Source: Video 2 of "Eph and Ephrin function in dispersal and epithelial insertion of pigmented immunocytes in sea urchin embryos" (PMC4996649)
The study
Pigmented immunocytes are immune cells of the sea urchin embryo (Strongylocentrotus purpuratus). They arise in the vegetal plate, become mesenchyme, migrate to the ectoderm and insert between its epithelial cells. The authors film these cells and test what the receptor Eph and its ligand Ephrin do in their distribution and insertion.

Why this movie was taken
It is part of the basic description of immunocyte behaviour, before any perturbation. It shows pigmented immunocytes in a living early pluteus larva; no treatment or injected marker is stated. The single greyscale panel looks like transmitted light (probably DIC), with no fluorescent label. Immunocytes are recognised by their pigment granules, reddish in life and dark here. Embryos were trapped under a coverslip at about 16 °C and can shift in the field, so judge cell position against neighbouring features. The sequence lasts 1.5 h in 180 frames (about 30 s apart if evenly spaced). No clock or scale bar is printed.

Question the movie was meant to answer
What do pigmented immunocytes do over 1.5 h at this stage, in their position and in their shape or activity?

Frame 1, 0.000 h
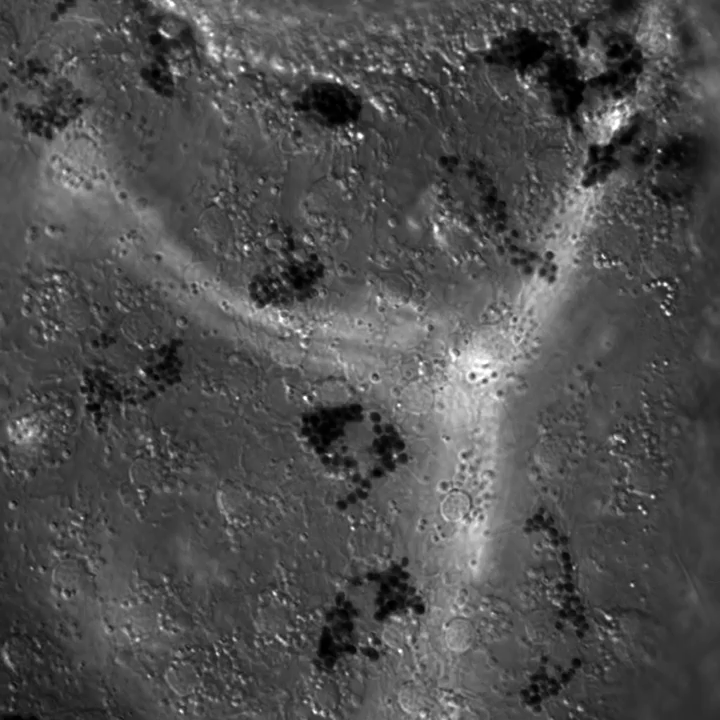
The pigmented immunocytes here sit in or just beneath the thin ectoderm of the early pluteus, each packed with dark granules. In sea urchins these granules carry echinochrome, a naphthoquinone pigment with antimicrobial activity, and pigment cells gather at wounds and invading microbes, so cells spread through the outer epithelium are well placed for surveillance. They arrive there by leaving the vegetal plate as mesenchyme, migrating and inserting between ectodermal cells. The movie asks whether they then stay put or keep moving and changing shape.

Around a dozen granule clusters are scattered across the epithelium, mostly separate, with crowding toward one edge where cell borders cannot be resolved. Their forms differ: one cell near the upper margin is compact and rounded, while others spread their granules into arcs, chains or an open ring around a granule-free area, perhaps the nucleus or clear cytoplasm. This suggests that extended and contracted states coexist, although unpigmented processes may reach further than the granules show. The ectodermal cells between them contain small vesicles and round outlines, some probably nuclei. The blurred, bright three-armed structure is probably the skeleton lying deeper, a useful landmark. A single frame cannot show whether any cell is migrating.

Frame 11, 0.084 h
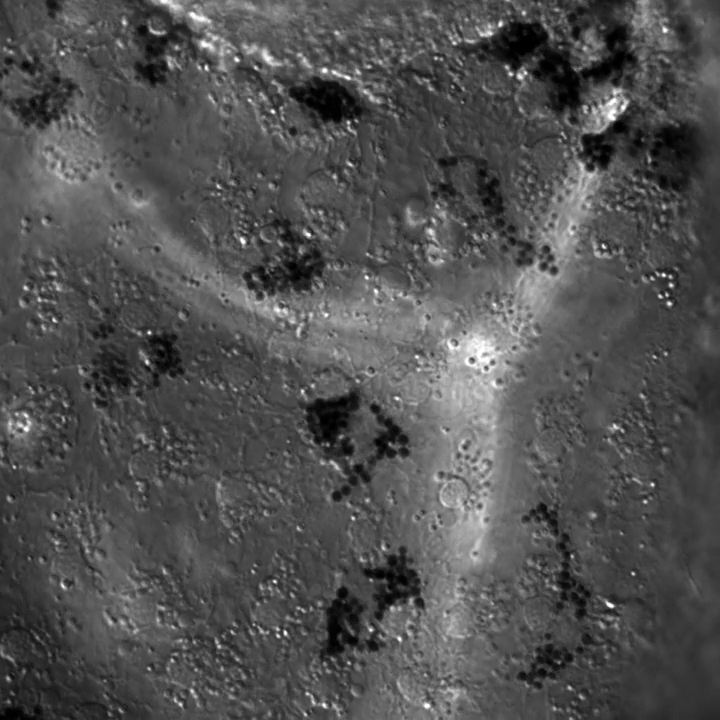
Over these five minutes the immunocytes hold their stations in the epithelium but rearrange their contents. The larva slips slightly as a whole, and against nearby ectodermal vesicles no cell changes neighbours or shifts by more than about one granule width, so any migration is slow compared with the internal activity.

The cell beside one skeletal arm shows this best. Its granules began as a single slanting chain, then a second row built up along the opposite side, leaving an arch around clear cytoplasm while the far end stayed put. The cell low beside the long rod briefly rings a clear centre: within two minutes a row over the top nearly joins its two lobes, then the link withdraws. In the left cell the granules linking two lobes thin, and the chain-like lower-right cell gains granules in the gap before its terminal cluster, which supports reading the two as one cell.

Different cells thus gather and spread granules without a shared direction, by cytoskeletal transport or by changing cell processes; without a membrane marker the two cannot be separated.

An unpigmented, vesicle-rich body beside the skeletal-arm cell also reshapes and pushes out a rounded, bright-rimmed lobe, as an amoeboid cell would, though focus may contribute.

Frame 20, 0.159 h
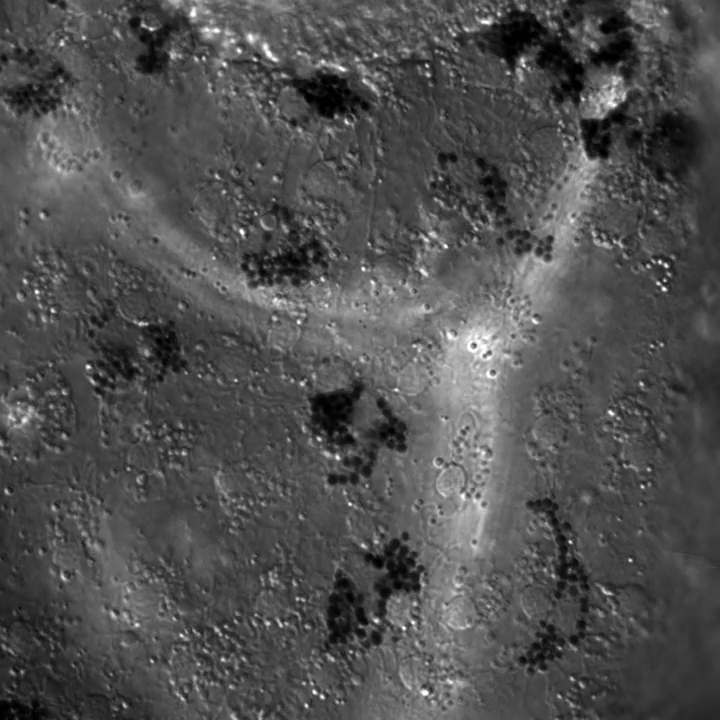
The immunocytes keep their positions while continuing to redistribute granules, and some changes now reverse. Relative to nearby ectodermal outlines, each pigmented cell stays within about a granule width of its site once the larva's slip is discounted, so still no net migration of these cells over nearly ten minutes.

The arch beside the skeletal arm breaks early: within a minute or two its thin crown opens, leaving a few granules stranded opposite the main row, while the end cluster over the arm stays anchored. This argues for a transient loop of a process or granule stream rather than steady extension. In the central cell, the slender tail of granules thickens into a short row with its tip nearly fixed, as if granules were gathering along an existing extension. The lower-right cell's chain now curves almost continuously into its terminal cluster, strengthening the one-cell reading. The compact upper cell loosens late, its granules fraying at one end.

Such local, uncoordinated changes fit a resident cell probing around its site, although granule transport inside unmoving processes could look the same.

The unpigmented body loses its rounded lobe and edges along the skeletal-arm cell's flank toward the skeletal junction, so it behaves unlike its pigmented neighbours: it probably crawls.

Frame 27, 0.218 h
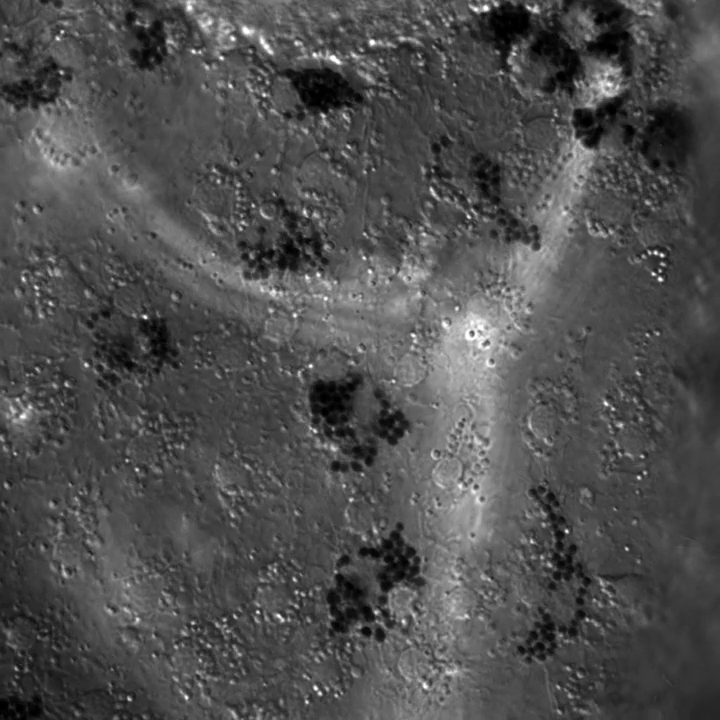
Several immunocytes now disperse their granules while one gathers its own, and all keep their sites beside neighbouring cells. At about 13 minutes the pigmented cells are still reshaping in place.

The cell low beside the long skeletal rod shows the clearest change: its two lobes are linked again by a line of granules over the top, forming an incomplete ring around clear cytoplasm, which favours one cell with a granule-excluding centre. The pigmented cell in the crook of the curved rod loosens from a compact mass into a wider scatter, and granules in the central cell's dense lobe become individually visible, partly through sharper focus. The upper cell does the reverse, drawing its frayed end into a smooth spindle.

Beside the skeletal arm, the broad end cluster narrows into a tapered chain and withdraws slightly, so its anchoring was not permanent.

Opposite changes in nearby cells argue against a shared mechanical effect and suggest local control, probably through the cytoskeleton, although whether the cell membrane moves too remains unseen.

The unpigmented body keeps advancing: its bright vesicles leave the skeletal-arm cell's flank and approach the edge of the skeletal junction.

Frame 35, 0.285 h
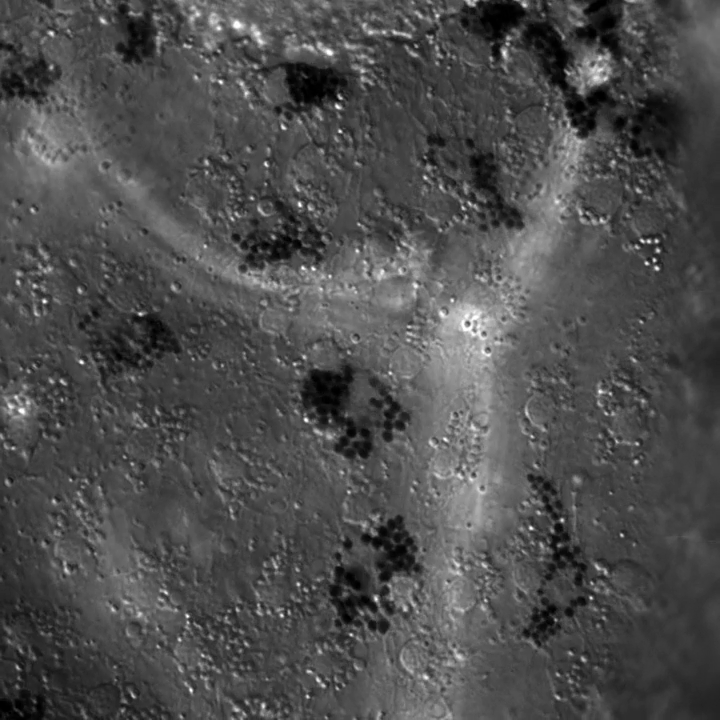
The immunocytes keep their sites within about a granule width or so while granules form several arcs and partial rings around clear cytoplasm. In the lower-right cell, the lower chain opens into a loop as granules fill its inner side, joining the terminal cluster to the main row by two routes. This further supports one cell with a granule-excluding centre, possibly the nucleus.

The cell beside the skeletal arm pulls its tapered end back a little further, and late in the interval a granule appears at its broken crown, partly restoring the bridge. The central cell's smaller lobe spreads into an arc while its lower tail shortens; the left cell fills the gap between its lobes. The upper cell loses its pointed end and becomes blockier, whereas the cell in the rod's crook spreads along the rod.

Reuse of the same paths suggests granules circulating through a persistent cell outline, although processes re-extending there would look similar.

The unpigmented body's bright vesicles now lie at the skeletal junction, next to a faint round outline that may be its leading part or an ectodermal nucleus.

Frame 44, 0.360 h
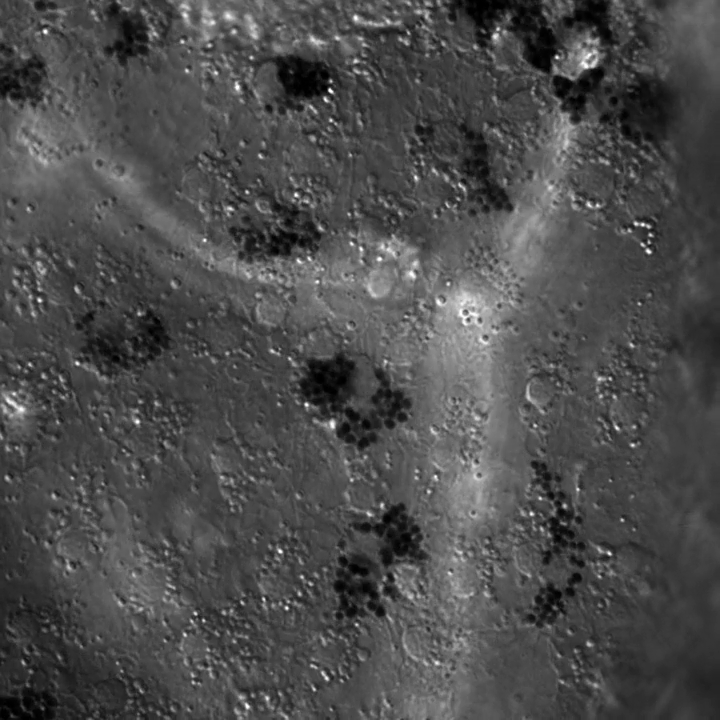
The immunocytes still keep their sites to within one or two granule widths at about 22 minutes, and the partial rings prove short-lived as granules leave some paths and fill others. The lower-right cell loses the inner side of its loop, leaving a sparse outer row joined to the terminal cluster, so the second route lasted only minutes. The left cell does the opposite: its filled patch opens into a bowl of granules around clearer cytoplasm. The cell low beside the long rod draws its granules into two tighter lobes, while the upper cell rounds up. Beside the skeletal arm, the crown stays incomplete and the main row is nearly fixed, so cells differ in how active they are.

The unpigmented body has arrived near the skeletal junction, where it sharpens into a bright-rimmed outline, then narrows to an oval beside bright vesicles. It has come from the skeletal-arm cell's flank, covering one to two of its own lengths in roughly 20 minutes, so it is probably a motile mesenchymal cell, although some sharpening may be focus and its path is least clear midway. In larvae of this species, unpigmented amoeboid cells travel through the blastocoel and touch other immune cells and epithelia (PMC5660111). No neighbouring immunocyte visibly moves toward it.

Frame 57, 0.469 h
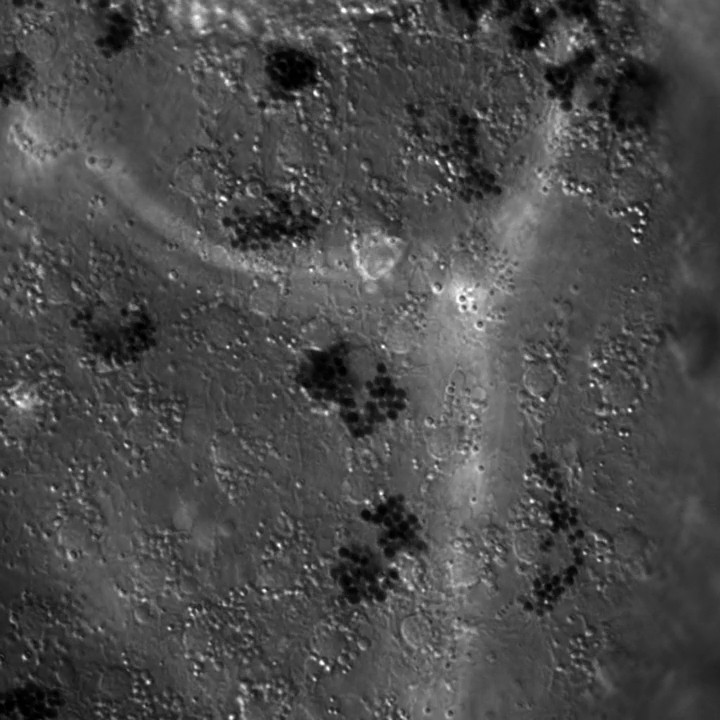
Most immunocytes still hold their sites at about 28 minutes, but several now gather granules inward. The upper cell contracts to a nearly round ball, and it now lies nearly two granule widths farther from the larval margin, measured against the ectoderm around it, than at the start. The cell low beside the long rod packs its lower lobe and opens the gap to the upper one. The left cell's bowl shrinks as granules collect on its lower side. The lower-right cell instead refills its sparse outer row into a continuous curve, so gathering is common but not universal. The main row beside the skeletal arm barely changes, while a fine, almost granule-free line arches over its clear centre along the old crown path, probably the cell margin. This favours a lasting outline that granules enter and leave.

The unpigmented body near the skeletal junction reshapes most, broadening from an oval into an angular, bright-rimmed outline, then tapering with a small knob at its lower end. Such changes fit a motile cell that has paused here, though focus may contribute. It remains near the junction, and nearby immunocytes do not visibly approach it, so contact or signalling between them is not shown.

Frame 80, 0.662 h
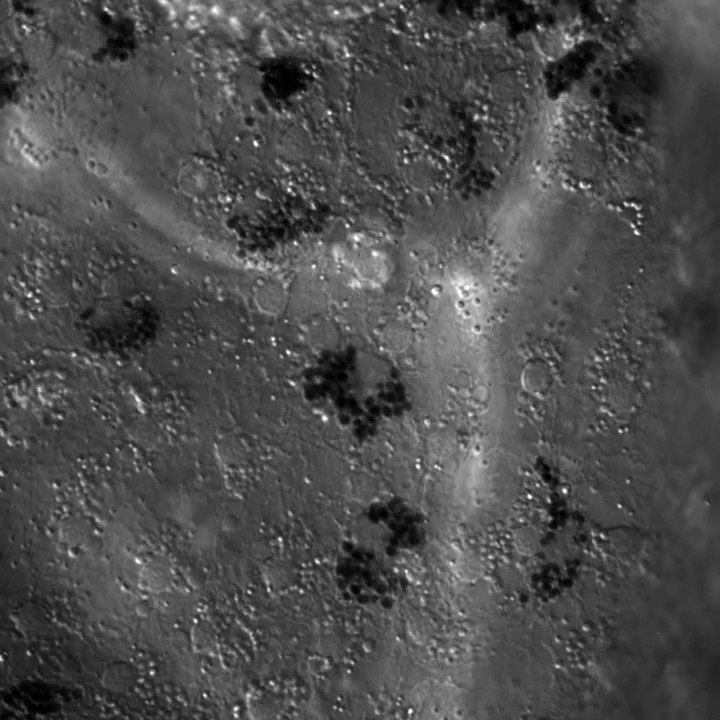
The upper immunocyte now creeps while most others stay in place: over these 12 minutes it shifts about one granule width against the ectoderm on every side, continuing away from the larval margin. The others go on opening and closing granule paths around clear cytoplasm. Beside the skeletal arm, the broken crown briefly fills at about 36 minutes, then scatters within minutes, while the main row stays put; this again favours reuse of a lasting cell outline. The lower-right cell loses much of its outer row and regains granules on the inner side. A fine, granule-free line runs outward from its flank, possibly a thin process, though it could be an ectodermal border. The central cell spreads its dense lobe into separate granules curving around a smooth round area, probably the nucleus. The crook's cell extends about a granule width along the rod toward the junction. Near the upper end of the skeletal arm, a forked cluster draws into a compact oval.

The unpigmented body rounds, becomes lobed, then broadens into a rough outline with bright vesicles, strengthening the case for a motile cell. Its broadening narrows the gap to the crook's immunocyte, but contact cannot be resolved.

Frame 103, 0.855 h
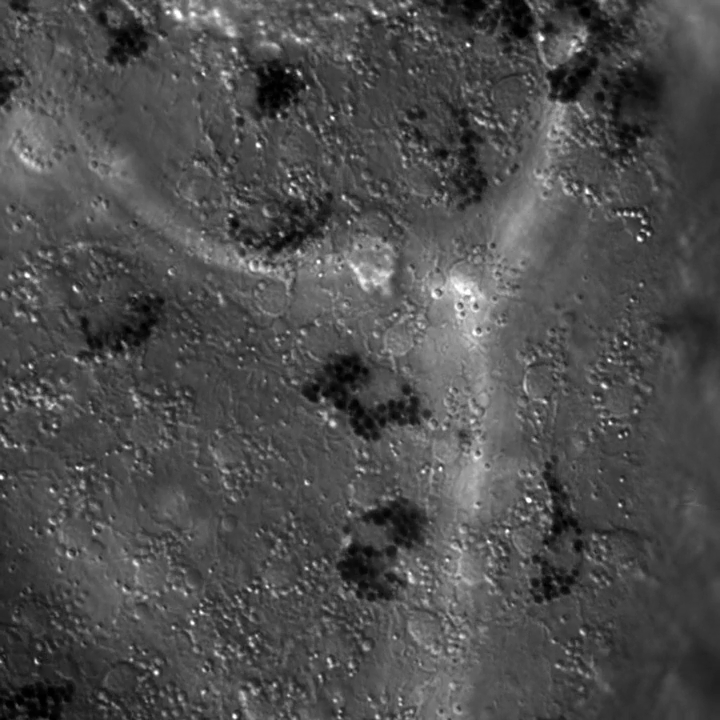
The upper immunocyte keeps creeping, by about another granule width, while its neighbours mostly reshape at their sites. At about 51 minutes its clear area and its granules have together moved some three to four granule widths through the surrounding ectoderm, so this looks like movement of the whole cell, although a cell at another depth sliding under a rolling epithelium could look similar. It stays compact as it goes.

Elsewhere granules shift from clumps toward arcs bordering clear cytoplasm. The central cell draws into a tight V at about 45 minutes, then sends its lower granules out as a thinning row toward the long rod. Its opposite edge and the smooth, nucleus-like area nearly stay put, so this is one-sided extension, not migration. The lower-right cell refills its outer row over the last few minutes, again closing a loop. The cell in the rod's crook opens into a bowl, and so does the left cell, whose clear centre shows faint radiating lines, perhaps cytoskeletal tracks or only surface texture.

The unpigmented body frays, then gathers into a smaller, tapered form whose retreating edge reopens the gap to the crook's immunocyte. Their earlier closeness was therefore temporary and produced no visible approach by the pigmented cell.

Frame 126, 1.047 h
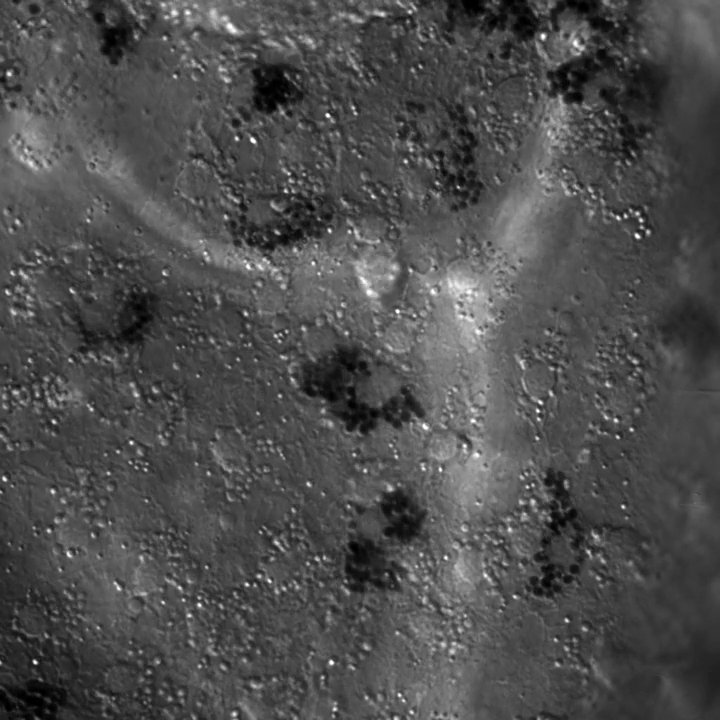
Most immunocytes keep their sites at about 63 minutes, cycling between granule-ringed and clumped states, while the upper cell's creep slows to about half a granule width. The cell low beside the long rod nearly encircles its clear centre early on, then over the next several minutes draws the arc back into two compact lobes joined weakly or not at all. It held this two-lobed form before, so the cell apparently returns to preferred granule sites, with its clear centre probably the nucleus.

Other cells differ: the central one thickens its outer lobe but keeps its row toward the rod, so that extension has lasted. The lower-right cell now rings an oval clear area while its upper chain shortens, and the crook's cell edges toward a ring. Beside the skeletal arm, granules spread into a wider field. The left cell's blurring is probably focus, so its apparent condensation is uncertain.

The unpigmented body rounds into a smoother, tapered form without leaving the junction, and no immunocyte visibly approaches it.

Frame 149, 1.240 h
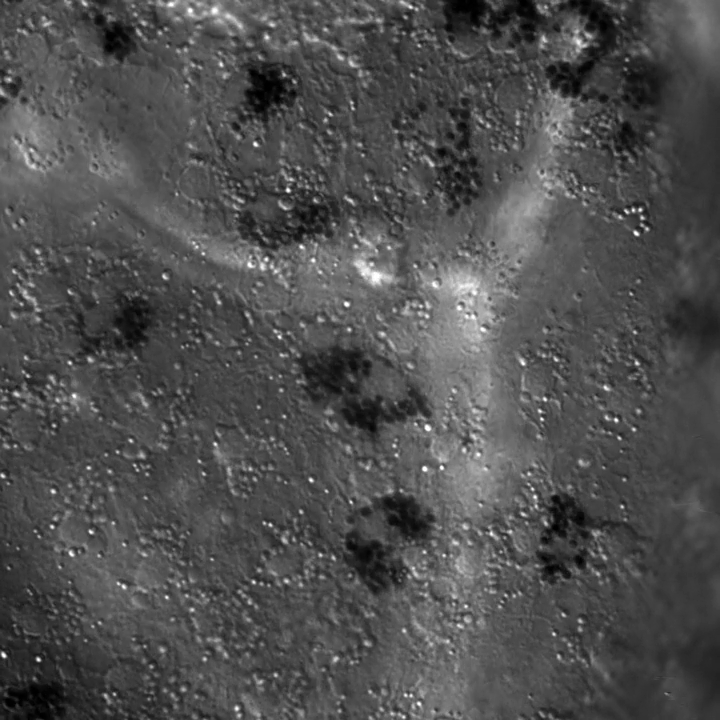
Two neighbours across the long rod remodel in different ways while most immunocytes hold their sites at about 74 minutes. The lower-right cell shortens by about a third: its upper chain and lower end both draw in, steadily through the interval, leaving a compact ring around a smaller clear area. Because both ends retreat, this looks like contraction rather than a step in one direction, and it continues a shortening under way since the start. The fine line at its flank persists without granules, so it could still be a process or an ectodermal border.

The cell low beside the rod does the opposite, adding granules a few at a time along its outer side until a sparse arc rejoins its two lobes. This repeats its earlier ring and supports cycling between two states. The central cell keeps its row toward the rod, and a faint line spans its open side, as it did earlier, perhaps the unpigmented cell margin; its softer granules probably reflect focus. The upper cell moves a little under one more granule width past the ectoderm beside it.

The unpigmented body keeps reshaping beside the junction, with no visible immunocyte approach.

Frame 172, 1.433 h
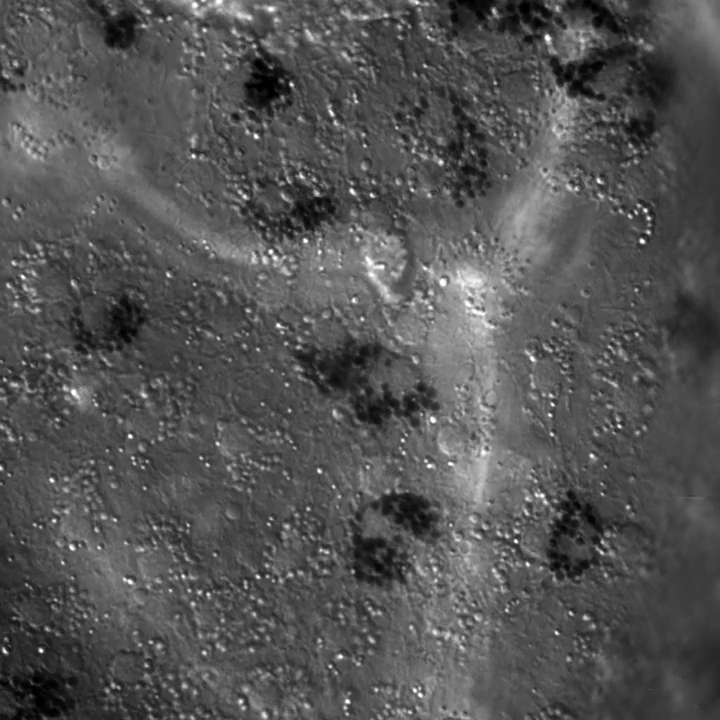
Most immunocytes remodel at their sites at about 86 minutes, and the upper cell, after its long creep, has almost stopped. The lower-right cell does not re-extend: its granule field stays at its new short length, while granules inside it spread to border an oval clear area as a nearly closed ring. Its contraction has therefore lasted. The cell low beside the long rod stretches its upper lobe into an arc that runs into the line of granules along its outer side, so the ring around its clear centre is nearly complete while the lower lobe packs into a block.

The central cell loses the short tip beneath its lower row, while its upper lobe frays outward. The crook's cell, which had extended toward the junction, now draws its rear edge slightly after it, a possible small step. Near the upper end of the skeletal arm, the cluster opens further into branching rows, probably granules entering processes.

The unpigmented body rounds, then over the last few minutes tapers to a point toward the central immunocyte. The skeleton sharpens too, so focus contributes, and no contact or pigmented-cell approach is visible.

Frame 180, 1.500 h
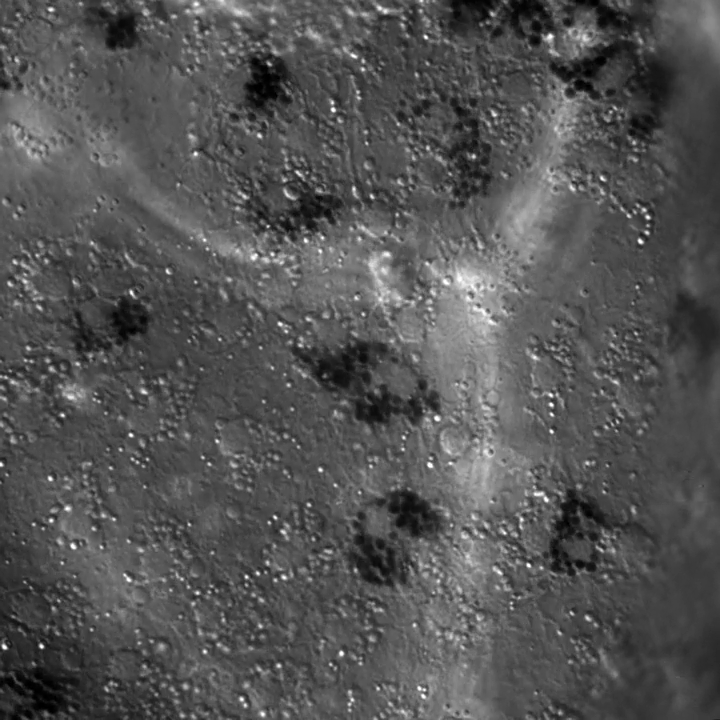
Most immunocytes end the 1.5 h close to the sites where they began, still moving granules, but the upper cell does not: it has crept about five granule widths, nearly the width of its granule mass, through the ectoderm around it. Residence is therefore the rule here, not absolute. Pigment cells in unchallenged larvae are also known to be motile, with surveillance-like migration (PMC5660111).

In the lower-right cell a row of granules comes to cross the ring, confining the main clear area to its lower end. The cell low beside the long rod loosens its lower block while its upper lobe compacts, but a sparse outer line still joins the two around the clear centre. Beside the skeletal arm, granules re-form much of the often-broken crown, once more along the old path. The central cell's outline barely changes, its granules bordering the smooth, nucleus-like area.

The unpigmented body's point toward the central immunocyte fades within about two minutes and the body shrinks to a ragged form, partly through focus, so that approach was transient.

Continual reshaping with occasional slow steps would suit local surveillance, but no target is seen, and without a membrane marker granule transport and process movement remain inseparable.

